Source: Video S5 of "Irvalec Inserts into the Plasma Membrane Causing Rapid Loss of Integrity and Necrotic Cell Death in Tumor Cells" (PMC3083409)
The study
The authors treat cultured human tumor cells with Irvalec, a synthetic cyclodepsipeptide related to the marine compound Kahalalide F, and use microscopy, dye assays, calcium imaging and electrical recordings to study how it affects the cells and their plasma membrane.

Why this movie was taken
Zinc ions are described in earlier work as acting on membranes, so the authors compared cells given Irvalec with and without zinc. A549 human lung cancer cells, pre-treated or not with 10 mM ZnCl2, receive 5 µM Irvalec with propidium iodide (PI) in the medium. PI is a red dye that is kept out of cells with an intact membrane and stains the nucleus once it can enter. Four panels: left column, without zinc ("W/O Zn"); right column, with zinc ("Zn 10 mM"); top row, phase contrast; bottom row, PI fluorescence (red) of the same fields. The text gives a 15 min treatment for this experiment; the frame interval is not stated, and no clock or scale bar is visible in the frames seen.

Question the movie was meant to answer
Does zinc change how the cells respond to Irvalec, in their shape and in PI entry, and if so how?

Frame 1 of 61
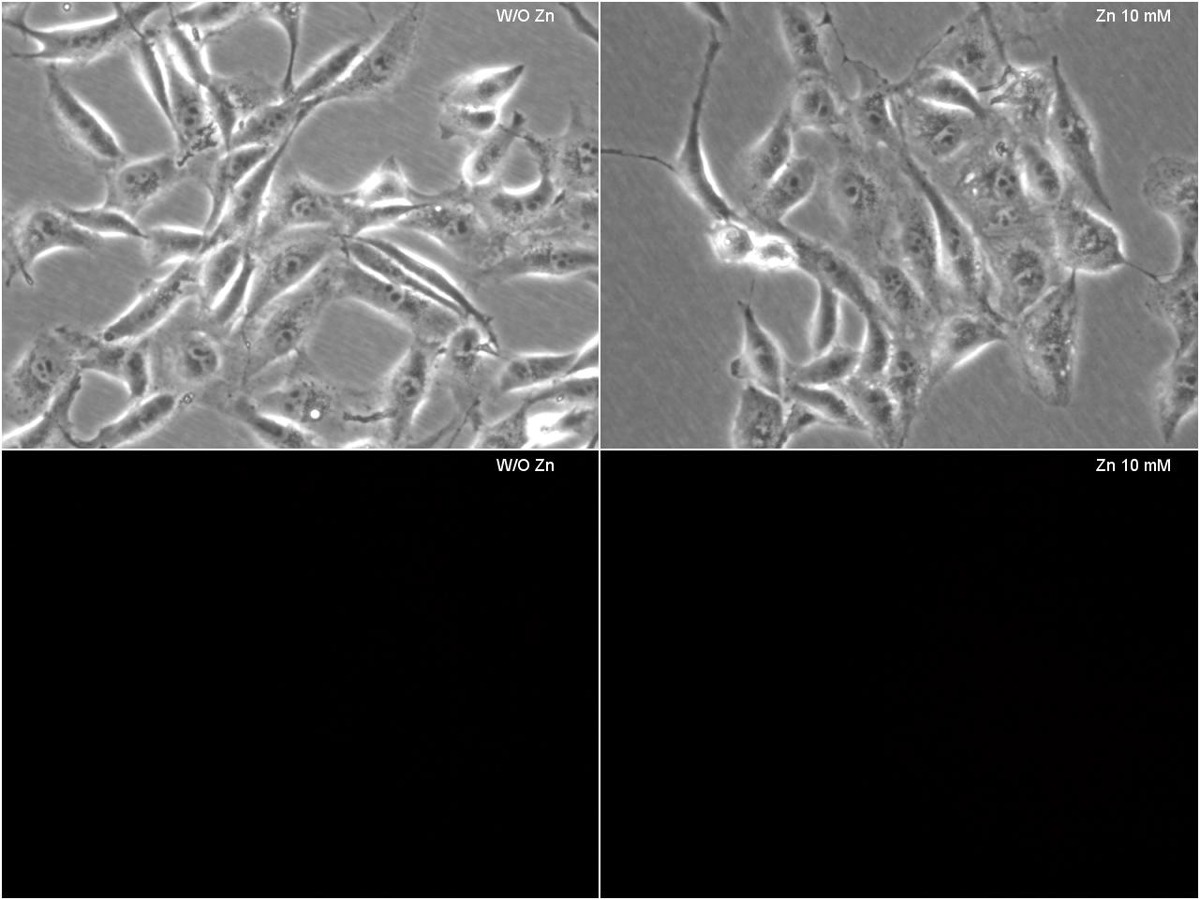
A549 cells are adherent lung carcinoma cells whose plasma membrane holds steep ion gradients: pumps keep sodium and calcium out and potassium in, which sets cell volume and supports the cytoskeleton that keeps the cells spread. The same barrier excludes PI, a charged dye that fluoresces strongly only once it binds nucleic acid, so nuclear PI will report a membrane breach big enough for a small molecule. Irvalec, an amphipathic peptide, acts at this membrane: in other tumor lines it binds through glycosylceramides and inserts into it [PMC4608773]. In other systems, millimolar zinc reduces leakage through several membrane-damaging agents, so the zinc arm tests whether it can do so here.

At this point both populations look intact by shape. Without zinc, the cells are spindle-shaped or flattened, with thin processes and distinct nuclei and nucleoli; with zinc, they are also spread, many in a cohesive island, so the pre-treatment has not by itself visibly rounded or swollen most of them. A few phase-bright, rounded cells in each field may be dividing or loosely attached. The PI panels are completely dark, without even the faint glow of dye in the medium, so PI may not be present or recorded yet, and this frame alone does not test the barrier. It also does not show whether Irvalec has been added.

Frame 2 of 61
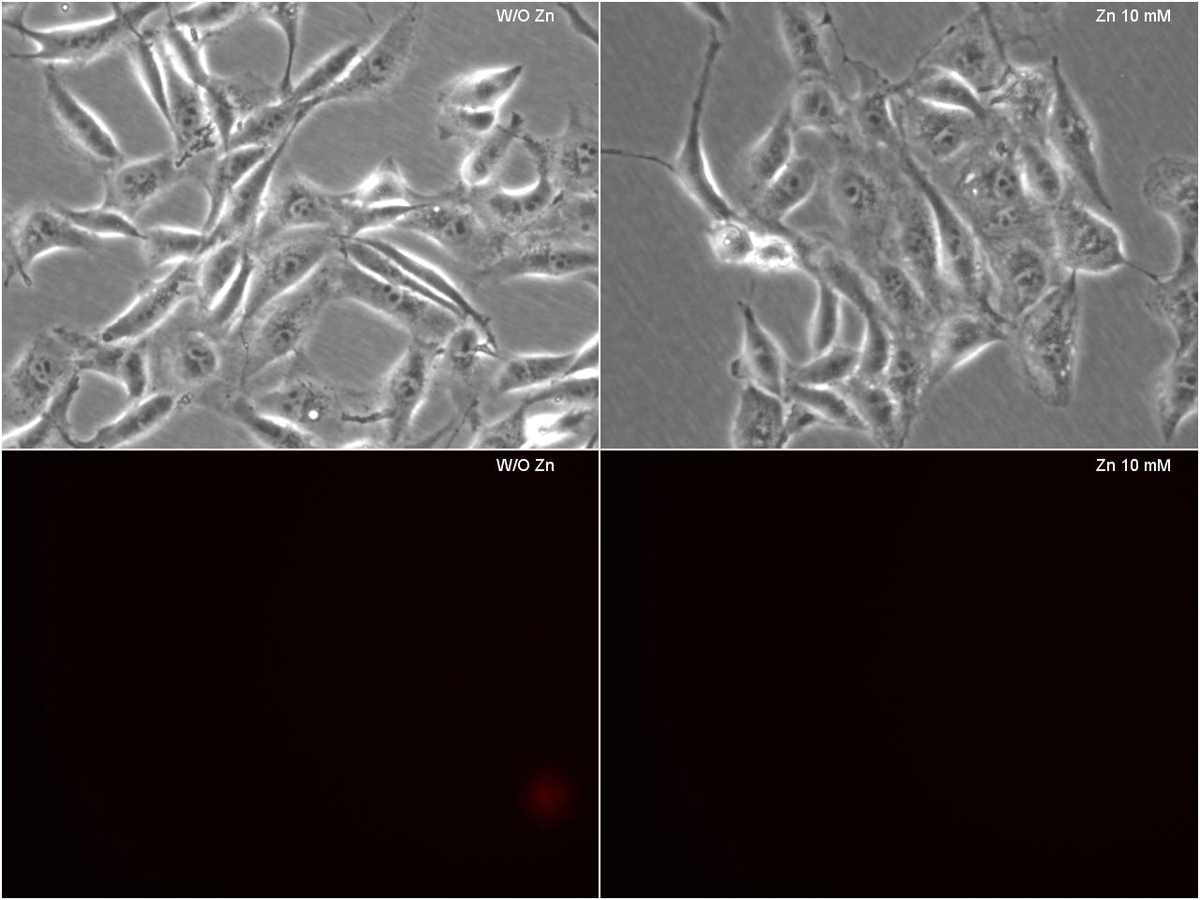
The attached cells in both arms still hold their membrane barrier: without and with zinc, they keep the same outlines, processes, nuclei and nucleoli, and no sharp nuclear PI signal appears. If Irvalec is already present, it has not yet opened a path wide enough for PI or visibly disturbed cell volume.

The one PI-positive object, in the field without zinc, is a blurred glow larger and softer than a nucleus in focus should be. It is probably a dead cell or nucleic-acid-rich debris drifting above the focal plane, its DNA already accessible, so it should not count as an early Irvalec response.

PI background also rises faintly and equally in both fields. Free PI is weakly fluorescent, so the dye, perhaps together with Irvalec, may have just been added; a change in illumination could do the same. Since both arms share the rise, it says nothing about zinc.

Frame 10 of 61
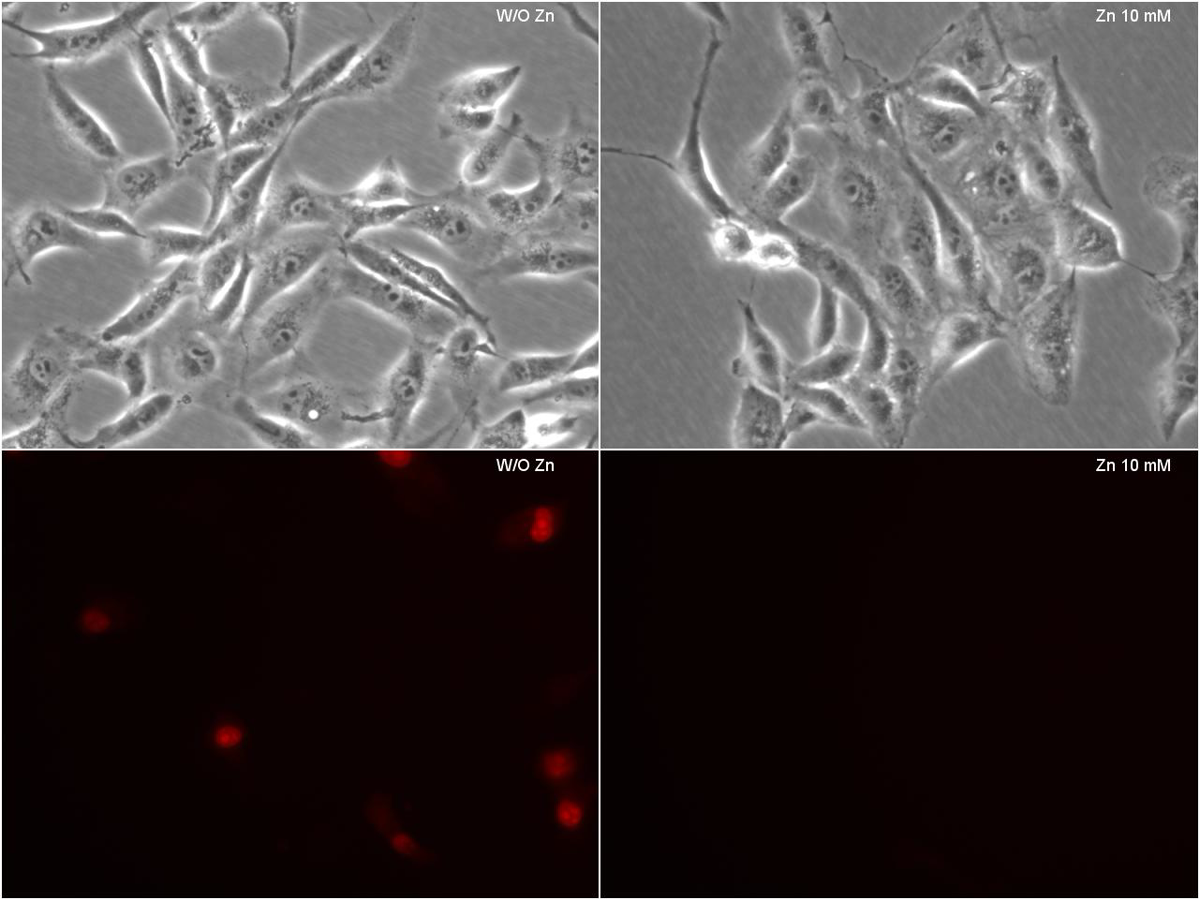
Without zinc, Irvalec-exposed A549 cells are now losing their membrane barrier one by one. PI first spreads as a faint haze through several cell bodies, then concentrates in their nuclei over the next two or three frames. This order fits dye crossing the plasma membrane, weakly binding cytoplasmic RNA, then accumulating on DNA; brighter patches within nuclei are probably RNA-rich nucleoli.

Most cells remain spread and keep their processes, although one spindle cell pulls back an end and becomes granular with small clear vesicles, and a few others change their edges. Six nuclei have newly filled against this small number of deformed cells, so some breaches probably precede gross collapse, but stained nuclei cannot be matched to individual phase-contrast cells to prove the order. Many neighbours still exclude PI, perhaps because they bind less peptide or repair their membranes better.

With zinc, the cells keep their shape and no nucleus clearly stains, but one cell already carries a barely detectable haze. Zinc therefore prevents PI entry in most cells and at least delays it in this one. Whether it blocks peptide binding, pore formation or an open pore cannot be told.

The early PI-positive object has drifted by about a nuclear width and sharpened into a nucleus-like body, making a previously permeable cell likelier than loose debris.

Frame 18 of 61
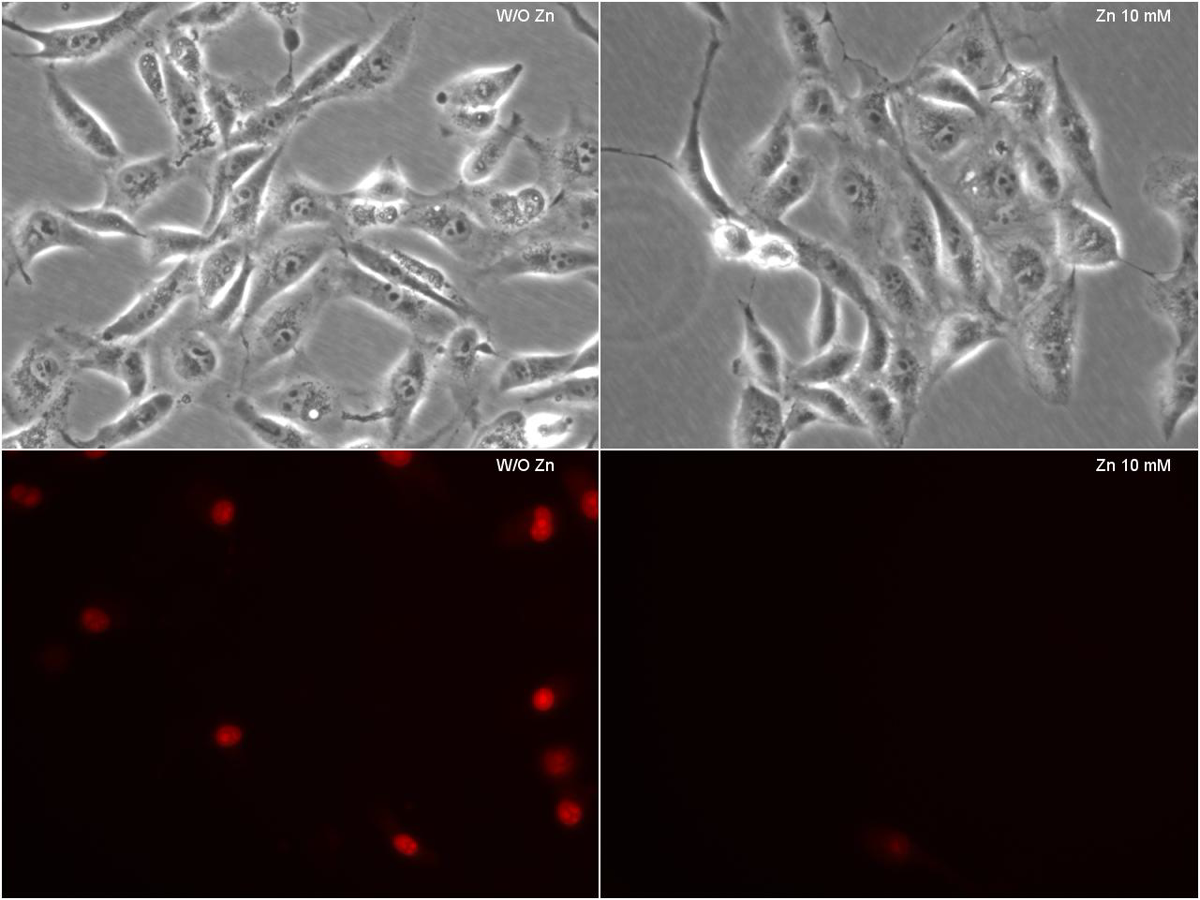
Without zinc, Irvalec keeps breaching A549 cells asynchronously: four more nuclei fill, from seven to eleven, all by about frame 15, and then entry pauses with only one or two cells starting to haze. In individual cells the faint cytoplasmic signal gives way to a sharp nucleus within two or three frames and then fades, supporting the idea that DNA captures dye entering through the membrane. Nuclei stained earlier change little and level off at quite different brightness, most of them well below the camera's limit, so each has probably filled its own accessible nucleic acid.

Several cells in this arm are also deforming, shortening and developing clear rounded bulges. This probably reflects blebbing or swelling as ions and water enter through the leaky membrane and the cortex loses its hold. I cannot match each deformed cell to a stained nucleus, so their order is unproven.

With zinc, the island stays spread, though a cell at its outer edge draws in slightly and gains a brighter margin. One cell slowly gains PI, with haze in its cytoplasm and a dim nucleus by the end. It fills far more slowly than the unprotected cells breached at the same time. Zinc protection is thus strong but not absolute; that cell could be less protected or damaged independently of Irvalec.

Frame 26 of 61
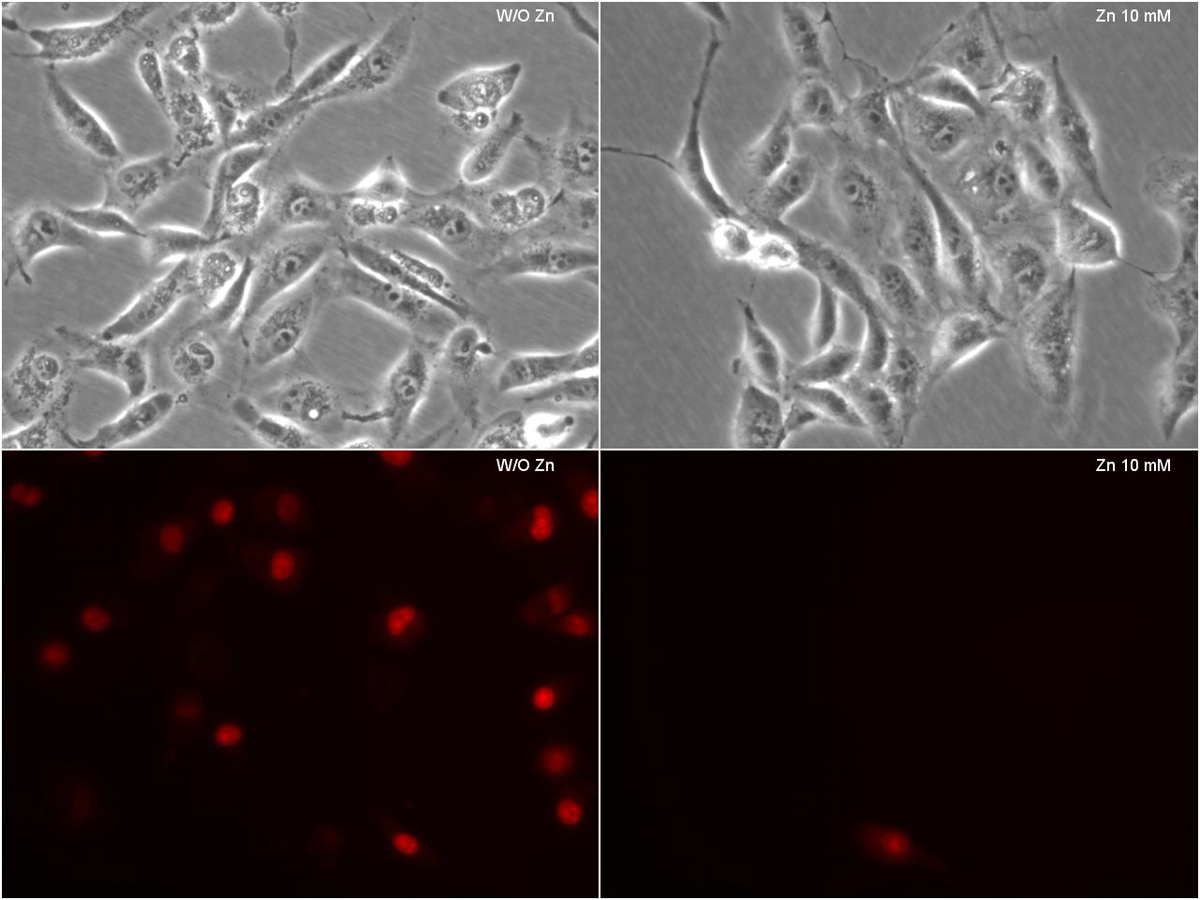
Without zinc, Irvalec now breaches A549 membranes in a burst rather than at a steady trickle. Few new cells take up PI at first, then about seven more nuclei stain from frame 22 on, giving about 19, and several other cells carry a faint haze. These cells probably crossed a damage threshold, such as enough bound peptide or exhausted repair, at similar times. In one cell, PI goes from haze to a bright nucleus in about three frames.

Some cells in this arm also become granular and rounder, and an isolated cell pair swells and develops clear vesicle-like bulges, consistent with osmotic influx and a failing cortex. Most remain attached and spread, so lost adhesion still does not explain the leak.

With zinc, the island largely keeps its shape and only the previously noted cell clearly gains PI. Its nucleus doubles in brightness over these eight frames and is still rising, while its cytoplasm stays hazy. Unprotected cells that leaked at the same time filled in about three frames, suggesting a smaller or less frequent leak under zinc, though one cell cannot establish this.

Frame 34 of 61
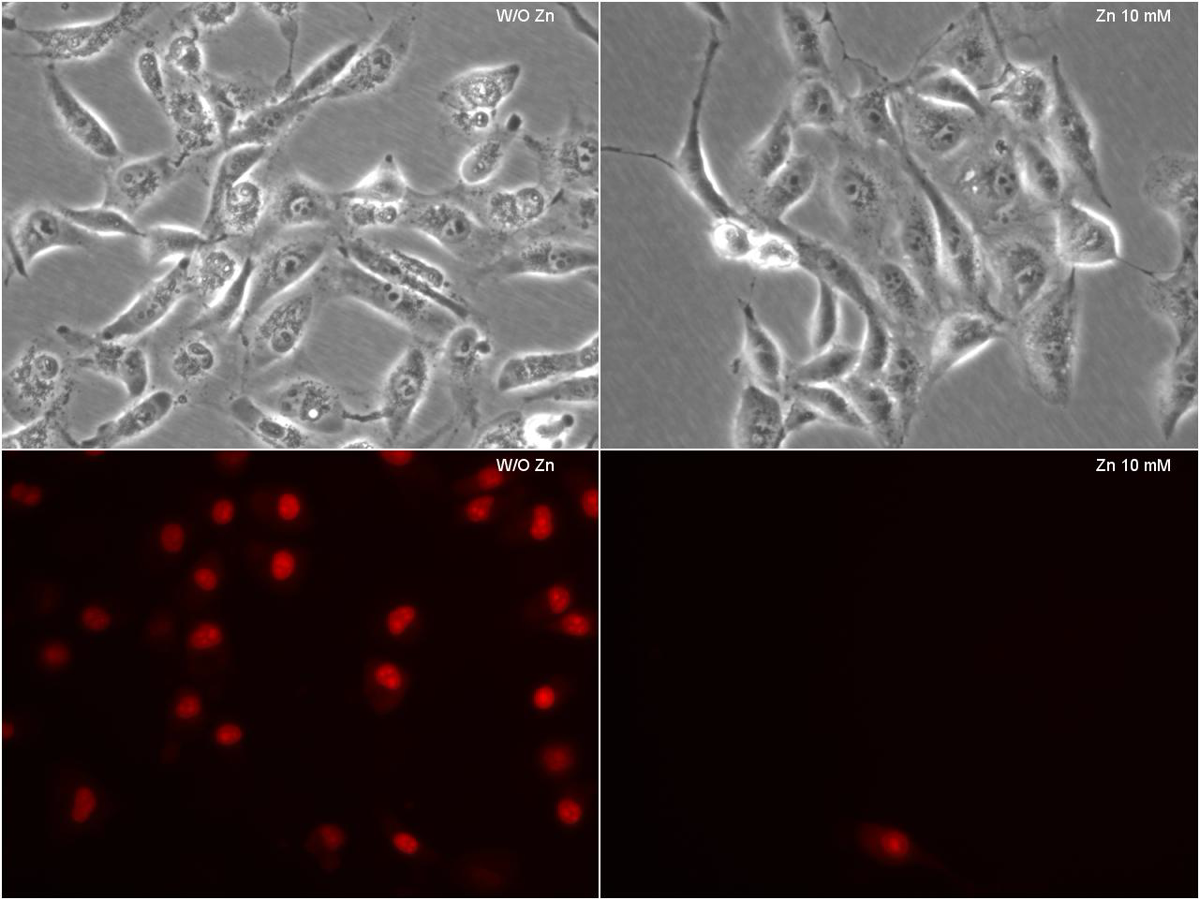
The burst of membrane failure without zinc continues: about 19 clearly PI-positive nuclei become roughly 28, most of the gain coming early in the interval. Nearly every cell that carried only a faint haze has gone on to a stained nucleus, and none has cleared. Once a cell leaks enough to haze, the breach seems to persist, so repair is probably failing or overwhelmed. A few new hazy cells show recruitment has not ended.

Cells in this arm also pull in their processes. One elongated cell shortens and rounds, leaving a dark knob on its retracted end, which probably reflects a cytoskeleton collapsing as ion gradients and calcium control fail. Most cells remain attached.

With zinc, most of the island keeps its shape, though an edge cell stays compact with a bright margin and one at the lower border begins to tighten. No second cell clearly takes up PI. The one leaky cell brightens more slowly than before and approaches a plateau, so protection holds while the unprotected population succumbs.

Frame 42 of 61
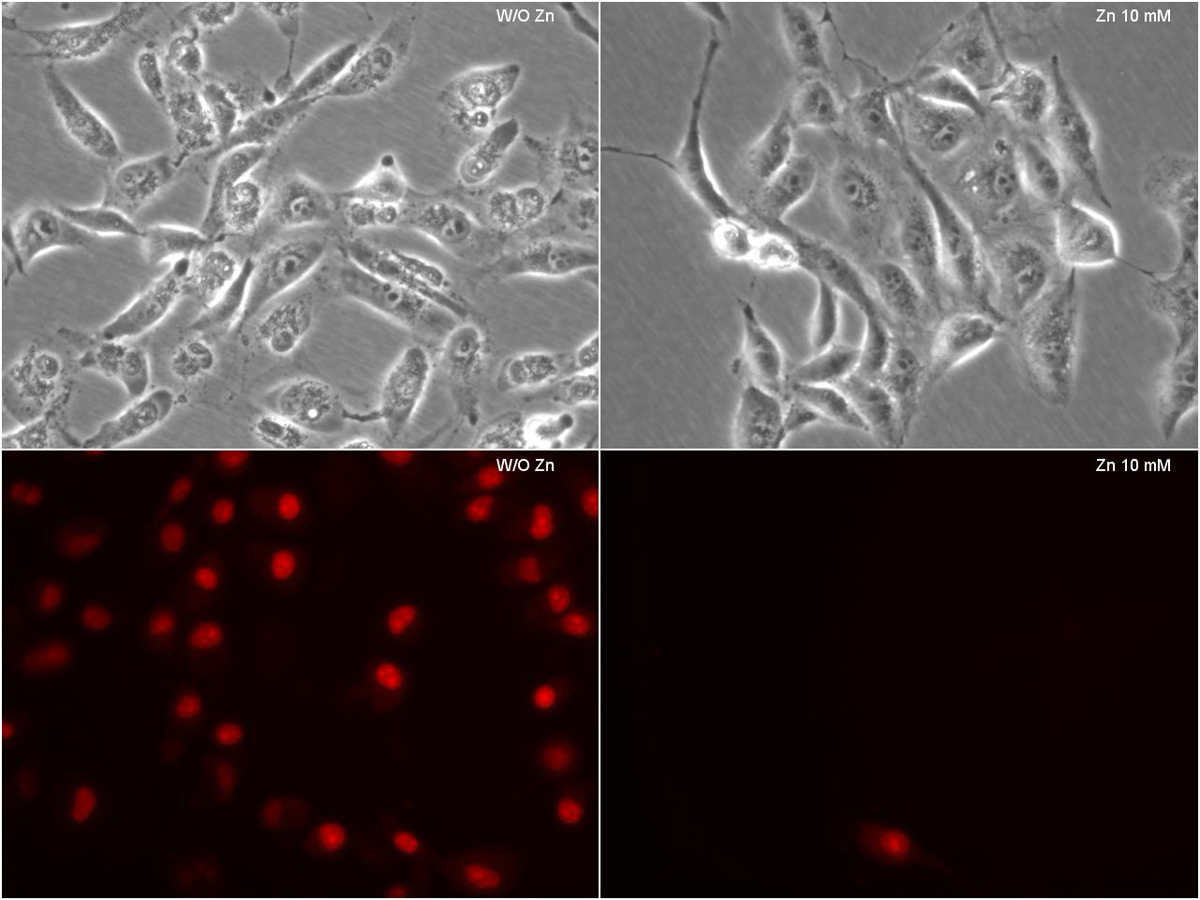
Without zinc, Irvalec keeps recruiting cells after the burst, with new cells hazing at a steadier pace: clearly PI-positive nuclei rise from about 28 to 38. Several cells that were hazy or unstained gain stained nuclei, and others are just starting to stain. One faintly hazy cell barely changes, so my earlier suggestion that haze leads on to nuclear staining needs softening: some leaks may be small or slow. Nuclei filling now also take about twice as long as those in the burst.

Cell collapse in this arm becomes more widespread. A cell at the lower edge withdraws its flat extension into a compact, granular body, and a long cell at the side shortens. Dark knobs appear on several cells, including the tip of a triangular one. These are probably blebs or retracting process ends, formed as calcium entry and ion loss disrupt the cortex, though calcium is not measured here.

With zinc, most cells keep their shape, but one at the island's lower border draws in an end and becomes compact and granular. The first leaky cell has nearly plateaued. A second cell now shows a very faint haze outlining its body, with a slightly brighter nucleus, so a second, much weaker PI entry is beginning.

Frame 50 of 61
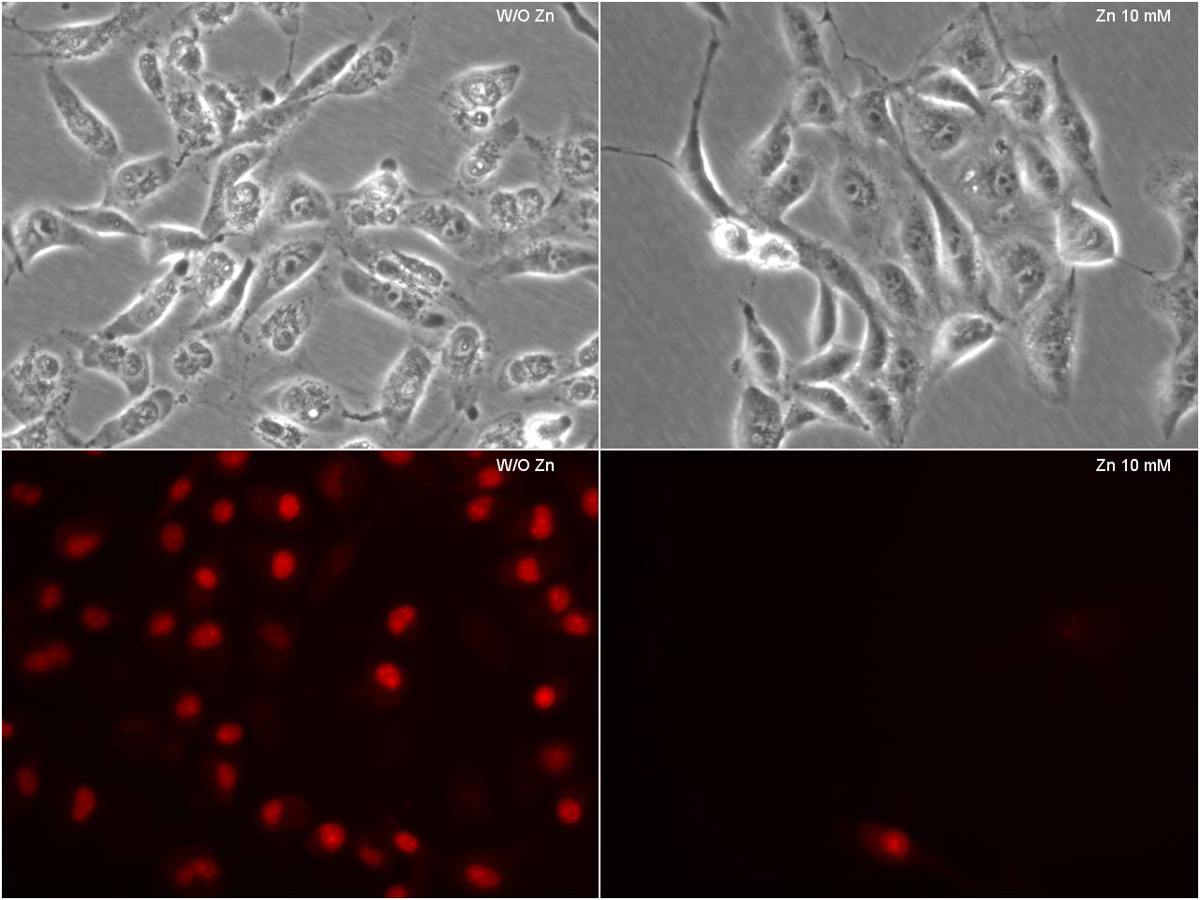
Without zinc, Irvalec is now breaching the more resistant remainder of the A549 population. Clearly PI-positive nuclei rise from about 38 to roughly 43, mostly because faintly stained cells fill in, and around ten cells that excluded the dye begin to haze. One of these takes about five frames just to reach a dim nucleus, slower than the roughly three-frame filling seen in the burst. Late responders probably carry fewer or smaller lesions, or still repair some.

Collapse continues in this arm: the triangular cell with the knob loses its smooth, tented shape and turns granular, while a long cell withdraws one end into a dark knob, consistent with the cortex and cytoskeleton failing.

With zinc, the second cell's faint haze strengthens steadily into a dim nucleus with surrounding cytoplasm, confirming a second leaky cell. Most of the island keeps its shape, although a small dark knob appears on one cell, like those without zinc. Zinc still protects nearly all cells, but this late, slow leak suggests that in some it delays rather than abolishes the breach.

